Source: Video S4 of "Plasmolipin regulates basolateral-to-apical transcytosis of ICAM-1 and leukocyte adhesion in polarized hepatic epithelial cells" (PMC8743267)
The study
The authors ask how the adhesion receptor ICAM-1 is distributed between surface domains of human hepatic HepG2 cells, which form spherical bile canaliculus-like lumens (BCs) between neighbours, and test the role of the membrane protein plasmolipin (PLLP).

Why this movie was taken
It is the PLLP_KO (CRISPR-edited) half of a comparison with wild-type cells. Basolateral ICAM-1 on live cells was labelled with antibody at 4 °C, then with a fluorescent secondary antibody, and cells were filmed at 37 °C. Red: labelled ICAM-1. Green: presumably SiR-actin, a live F-actin probe used to visualise BCs (colour key not stated). Left panel: red alone; right panel: merge. Confocal time-lapse, one frame every 10 min, 0 to 90 min. Scale not given for the movie.

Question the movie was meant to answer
Where does the labelled ICAM-1 go over 90 min in cells lacking PLLP, and does this differ from wild type?

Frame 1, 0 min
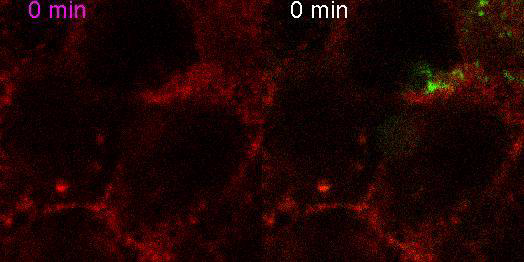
HepG2 cells are hepatocyte-like: neighbours seal off a small apical lumen, the bile canaliculus (BC), lined by actin-rich microvilli, while the rest of their surface is basolateral. Hepatocytes send many apical proteins first to the basolateral membrane, then internalise them and carry them across the cell in vesicles (transcytosis). ICAM-1, the adhesion receptor that leukocytes bind, may use this route. PLLP, a four-span membrane protein of the MAL family, is a candidate for the sorting machinery, and these cells lack it. Cold labelling blocked endocytosis, so warming releases a surface cohort whose fate can be followed.

At the start, labelled ICAM-1 lies mainly along cell borders, clearest as a thin arc where neighbours meet, while the cell interiors are mostly dark. Broader patches are probably membrane cut obliquely. A few bright puncta could be antibody-clustered receptor or early endosomes. Presumed F-actin concentrates in an irregular focus with a faint curved extension, perhaps a BC edge; a dim rounded haze nearby may be a BC out of focus. ICAM-1 already borders the bright focus, so later proximity alone would not prove delivery. Little ICAM-1 fills the haze, making it a useful place to watch, although antibody crosslinking could itself drive uptake.

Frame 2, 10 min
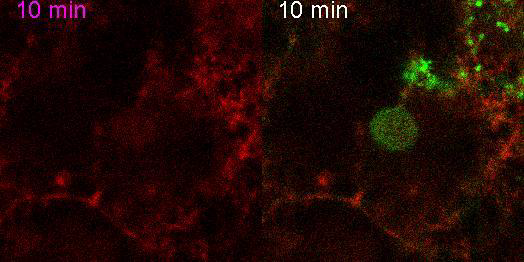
The rounded structure now reads more convincingly as a bile canaliculus: the dim haze has become a sharply bounded disc with presumed F-actin signal throughout, about four times brighter. A lumen is unlikely to assemble this completely in 10 min, so a focal shift after warming probably contributes. If the probe is SiR-actin, continuing uptake could add to it, since its signal climbs during incubation in other tissue [PMC8303455], and the cytoplasm across the BC roughly doubles too. An even fill could be a microvillus-rich wall cut face-on, which fits the phalloidin-like SiR-actin staining of HepG2 BCs [PMC11006420]; probe pumped into the lumen is less easily excluded than ruled in. The neighbouring actin focus has also opened into a lobed cluster, through remodelling or a new optical plane.

ICAM-1 is still largely peripheral. The arc between neighbours and its nearby punctum persist, while label on the far side of the adjacent cell looks more clumped, compatible with clustering or early endocytosis. The ICAM-1 band below the actin focus has faded, but the plane change prevents reading this as uptake. Only a faint ICAM-1-channel haze overlaps the disc, with no bright rim, so apical delivery is not established.

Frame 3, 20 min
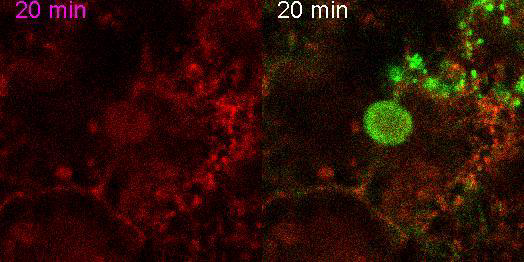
The cells may be starting to draw basolateral ICAM-1 into endosomes. Label along the far side of the BC-bearing cell has resolved into discrete puncta, and more puncta lie in the cytoplasm below. The ICAM-1 arc between neighbours keeps its label, however, so no matching loss from that stretch of lateral membrane is seen. Twenty minutes at 37 °C is ample for endocytosis, so early uptake may well work without PLLP, although a focal shift or antibody crosslinking could also contribute.

The BC keeps its size while its presumed F-actin signal about doubles and becomes roughly a quarter stronger at the edge than in the centre. That favours an actin-rich apical cortex cut near its widest plane over simple probe filling the lumen, though further probe loading could supply part of the brightening. The neighbouring actin cluster has separated into rounded foci reaching toward the cell border, one of them just above the BC, perhaps microvilli or cortical patches.

ICAM-1-channel signal over the BC is clearer but diffuse, without a matching rim, and it rises only in step with the cytoplasm of the cell across the lumen. Bleed-through or out-of-focus label could explain it, so apical arrival remains unproven.

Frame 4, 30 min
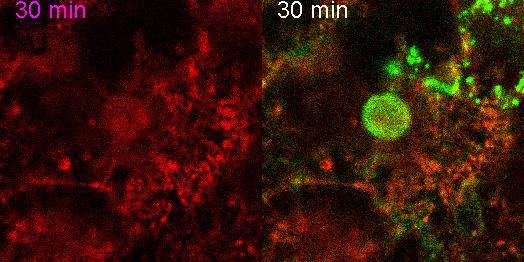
ICAM-1-positive structures now occupy much more of the cytoplasm between the BC and the cell's far side, a region that was nearly dark at 20 min. Many look like small rings, as if label lined endosomes or vacuoles, though membrane folds cut obliquely could look similar. The arc between neighbours persists on one side, while its descending part has given way to puncta and short curves. Endocytosis could produce this without PLLP. But the texture appears across the whole region within one interval, and label rises in the cell below at the same time, so a new focal plane explains it at least as well.

The BC keeps its size and actin-rich edge, but its ICAM-1-channel signal gains by about 40%, against little more than 10% in the cytoplasm of the cell across the lumen. This is the first sign that the canalicular signal outpaces its surroundings; it is spread through the disc rather than along the rim. Bleed-through now looks less likely than I suggested: the bright actin foci nearby, some now joined into a curved band, have little matching signal. Microvillar ICAM-1, luminal material or out-of-focus label remain possible, so some apical arrival is plausible but unproven.

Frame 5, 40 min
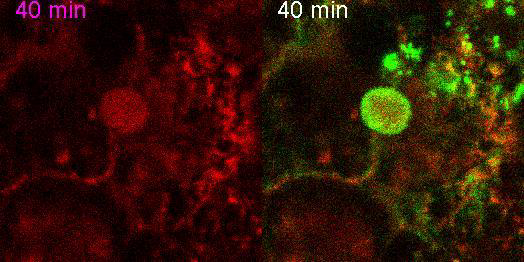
The BC now holds a distinct pool of ICAM-1-channel signal, about three times brighter than the cytoplasm of the cell across the lumen: it fills almost the whole disc with a sharp boundary, while presumed F-actin stays strongest at the rim. The brighter actin foci beside it still have little matching signal, arguing against simple bleed-through. ICAM-1 on microvilli projecting into the lumen would fit, as ICAM-1 sits on actin-rich canalicular microvilli in HepG2 cells [PMC11006420], and would mean that some label reaches the apical side without PLLP. Antibody or dye released into the lumen, or autofluorescent contents, could look the same.

The labelled arc between neighbours now turns smoothly upward and leads to the BC, as expected if the lateral membrane ends at the lumen. The other limb, running down between the BC-bearing cell and the cell below, still shows no continuous label. The ring-like structures have largely gone from the central cytoplasm, leaving clumps concentrated along the cell's far side. Such a wholesale change suggests a new focal plane more than vesicles moving back outward, so no net direction of traffic can be read here, and the rings cannot be counted as endosomes.

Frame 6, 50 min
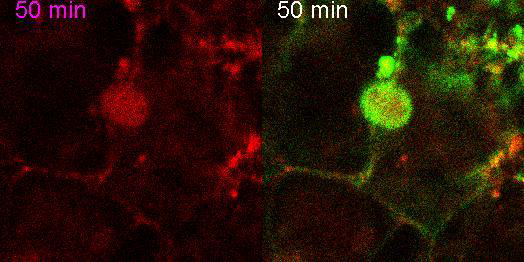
The BC's ICAM-1-channel pool brightens a little while label around it thins out. The disc gains about 15% although the cytoplasm of the cell across the lumen falls by a fifth and that toward the far side by a third, so out-of-focus label from overlying cytoplasm is a less likely source. The pool still fills the interior without an ICAM-1 rim, so receptor on microvilli and released antibody or dye remain indistinguishable.

The cell borders now form a connected, faintly actin-lined network. Labelled membrane runs into the BC from below and continues above it, as expected for a lumen sealed between two neighbours. The descending border is visible again, so its break at 30 min was probably focal rather than uptake. ICAM-1 on the far side is gathered into bright clusters along a border, with few cytoplasmic puncta; one distinct punctum lies in the BC-bearing cell beside the lateral membrane.

A small actin-rich body abuts the BC, probably the rounded focus that has lain just above it since 20 min and now sits closer. It overlaps an ICAM-1 spot that the nearby foci largely lacked. A chain of actin foci continues from it along the labelled border above. It could be a side lumen or an apical vacuole, but no fusion is visible.

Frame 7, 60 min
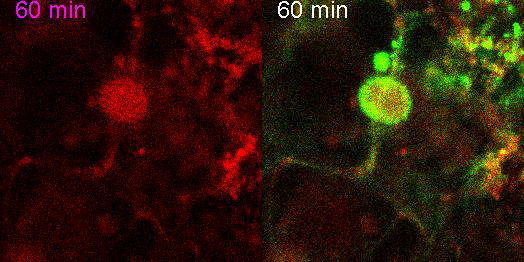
The BC's ICAM-1-channel pool gains a further 15-20% while the cytoplasm of the cell across the lumen hardly changes, so if this is receptor on microvilli, labelled ICAM-1 is still accumulating on or being retained at the apical side without PLLP. Label also rises in the BC-bearing cell's cytoplasm and along its far side, and parts of the labelled borders below are lost, so a new focal plane could contribute. Presumed F-actin remains strongest in the BC's cortex, though less markedly than at 40 min, while the ICAM-1 channel dominates the centre; released antibody or dye in the lumen therefore remains possible.

A small ICAM-1 spot lies just outside the BC's actin rim, in the opposite neighbour. A similar spot has held this place in every frame since 0 min, before warming could have delivered it. It is therefore more likely a stable surface cluster or pre-existing compartment than an endosome newly arriving under the apical membrane.

A narrow gap now separates the small actin-rich body from the BC, and it carries less ICAM-1 signal. My side-lumen reading at 50 min is weakened: their contact may have been a projection effect, and the ICAM-1 there may have belonged to the adjacent lateral membrane.

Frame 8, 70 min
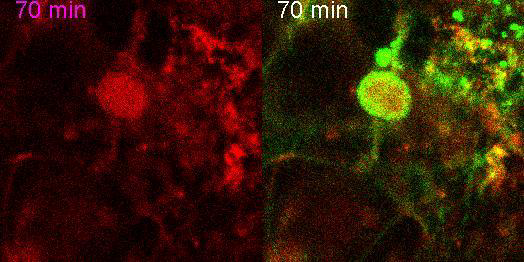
The BC holds its ICAM-1-channel pool, about as bright as at 60 min and still strongest in the centre inside the presumed F-actin cortex. Retention on microvilli would explain this, meaning that some receptor reaches and stays on the apical side without PLLP; antibody or dye trapped in the lumen would explain it equally well.

ICAM-1 label rises in the cytoplasm between the BC and the far side, with more small clumps. The lateral membrane directly below the BC keeps both its ICAM-1 label and its actin line; what fades is the arc bordering the cell below. Uptake confined to that stretch is possible, but a tilt or shift of the focal plane is the simpler reading, because the membrane nearer the BC is unaffected.

The isolated punctum in the BC-bearing cell beside the lateral membrane and the small spot beside the BC's rim both keep roughly the same position relative to the lumen. Neither shows net apical transport over this interval, although faster trips could fall between frames. The small actin-rich body remains ICAM-1-poor, so labelled receptor does not simply follow F-actin.

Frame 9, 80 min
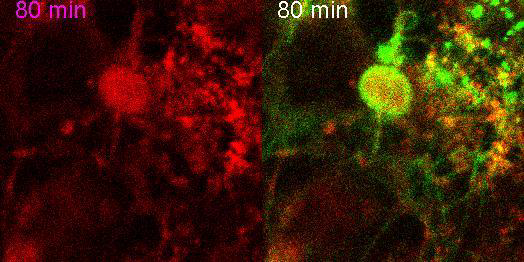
The cell beside the BC now shows many more discrete ICAM-1-positive structures: small clumps crowd the cytoplasm from near the canalicular wall to the far side, where 70 min showed mostly diffuse label. Endosomes carrying internalised receptor are one possible identity, in keeping with uptake without PLLP. The whole region changed texture at once, however, and thin actin strands appear toward its lower and far edges, as near a cell surface. A plane now closer to that surface would bring folded, still basolateral ICAM-1 into view. No stream of vesicles toward the lumen is seen.

The BC keeps its ICAM-1-channel pool inside the presumed F-actin cortex, with no clear gain, so retention and trapped probe remain equally possible. The punctum in the opposite neighbour, near the arc and labelled since 0 min, brightens again and looks ring-like but is hardly closer to the BC; the one in the BC-bearing cell dims.

The lateral membrane below the BC remains a thin ICAM-1 line. The small actin-rich body touches the BC again, and the actin chain running from it along the labelled border above now ends in a clear loop, where earlier frames had only a diffuse patch. A side branch or microvillar protrusion is possible, but no connection is resolved.

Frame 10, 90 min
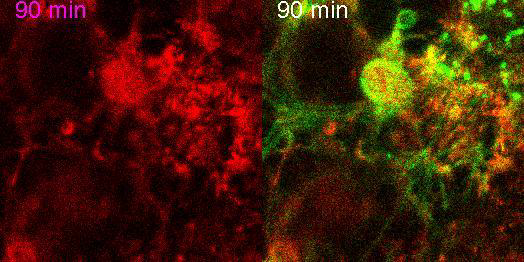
At 90 min, the cell beside the BC is filled with dense ICAM-1 clumps, now reaching the canalicular wall. The cluster beside the lumen's upper side has enlarged and nearly joins the BC. Endosomes gathering subapically would fit. But a finely striated actin texture now runs through the same region and thin actin projections leave its lower edge, as expected near a cell surface, so much of the label may be folded basolateral membrane entering the plane. The lateral line below the BC has blurred and the BC's edge is less sharp on this side, which supports such a shift. No compartment is seen fusing with the lumen.

The BC keeps its interior pool without a clear gain over its surroundings. The actin-rich body above it is no longer separate: a tapered actin stalk now rises from the BC wall along the labelled border to the ring. A side branch is possible, though the border itself could supply both the shape and the ICAM-1. The punctum in the opposite neighbour looks hooked, perhaps a vacuolar compartment, and has not approached the lumen.

Overall, some uptake without PLLP is likely and some apical arrival plausible, while abundant label remains outside the BC. Whether PLLP loss slows or reroutes ICAM-1 requires the wild-type movie and more cells.

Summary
HepG2 cells enclose an apical lumen, the bile canaliculus (BC), between neighbours. Hepatocytes can supply it by transcytosis: basolateral proteins are internalised and carried across the cell in vesicles. Here a surface cohort of ICAM-1 was followed in cells reported to lack PLLP.

At 0 min label lay mainly at cell borders, and the BC was a faint haze with little ICAM-1. By 20 min puncta lined the far side of the adjacent cell, possibly early endosomes, and the BC had a bright presumed F-actin cortex, partly perhaps through probe loading. From about 30 min ICAM-1-channel signal in the BC outpaced its surroundings: relative to the cytoplasm of the cell across the lumen it was 1.7-fold at 20 min, 3-fold at 40 min and about 5-fold from 60 min on, with no further relative gain. Peripheral clusters remained, and by 90 min dense clumps reached from the far side to the canalicular wall, in a plane that also showed actin strands of a nearby cell surface. Repeated focal changes made borders and compartments come and go, so individual routes and any fusion with the lumen stayed unresolved.

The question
The movie answers partly where label goes. Without PLLP, some ICAM-1 probably enters endosomes, but the clumps at 30, 80 and 90 min could largely be basolateral membrane entering the plane. Much label stays in peripheral clusters and clumps outside the BC (70 and 90 min). ICAM-1-channel signal also builds up inside the BC between 20 and 60 min, so some apical arrival is plausible, and a complete block is not shown. Focal drift and antibody or dye in the lumen limit that reading.

On its own it cannot show a difference from wild type. In the companion wild-type movie the BC fills more strongly: its ICAM-1-channel signal rises from 10 min, is saturated by 50 min and stands about nine times above the field median, against roughly four to five times here, with fewer bright peripheral clusters. That fits slower or smaller delivery without PLLP, but it compares one BC per genotype with unknown display scaling and different starting label. Matched quantification over many BCs is needed.

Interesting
1. The ICAM-1-channel pool fills the BC interior inside its actin cortex (50–70 min). It could be receptor on microvilli, where ICAM-1 is known to sit in HepG2 BCs [PMC11006420], or antibody shed into the lumen. The pattern is clear; its cause is uncertain. Bleed-through is unlikely to dominate, because neighbouring bright actin foci, and the bright wild-type BC at 0 min, have little ICAM-1 signal. Photobleaching would help: quick recovery favours a soluble pool. Tagged ICAM-1 without antibody, and a secondary-only control, would test the rest.

2. One cell bordering the BC becomes crowded with labelled clumps by 90 min, while its opposite neighbour shows few. Neighbours sharing a lumen may differ in ICAM-1 expression or uptake, or the plane may graze the first cell's surface while crossing the second cell's nucleus. Confidence is low. Z-stacks with endosome markers and surface ICAM-1 measured per cell would decide.

3. An actin-rich body lies above the BC from 20 min, with a chain of actin foci along the labelled border beyond it from 50 min; by 80–90 min this reads as a stalk ending in a ring. It may be a side branch, an apical vacuole joining the lumen, or simply the actin-lined border between neighbours. Shape is moderately certain, continuity is not. Faster volumetric imaging with apical and tight-junction markers, and a luminal tracer, would test it.

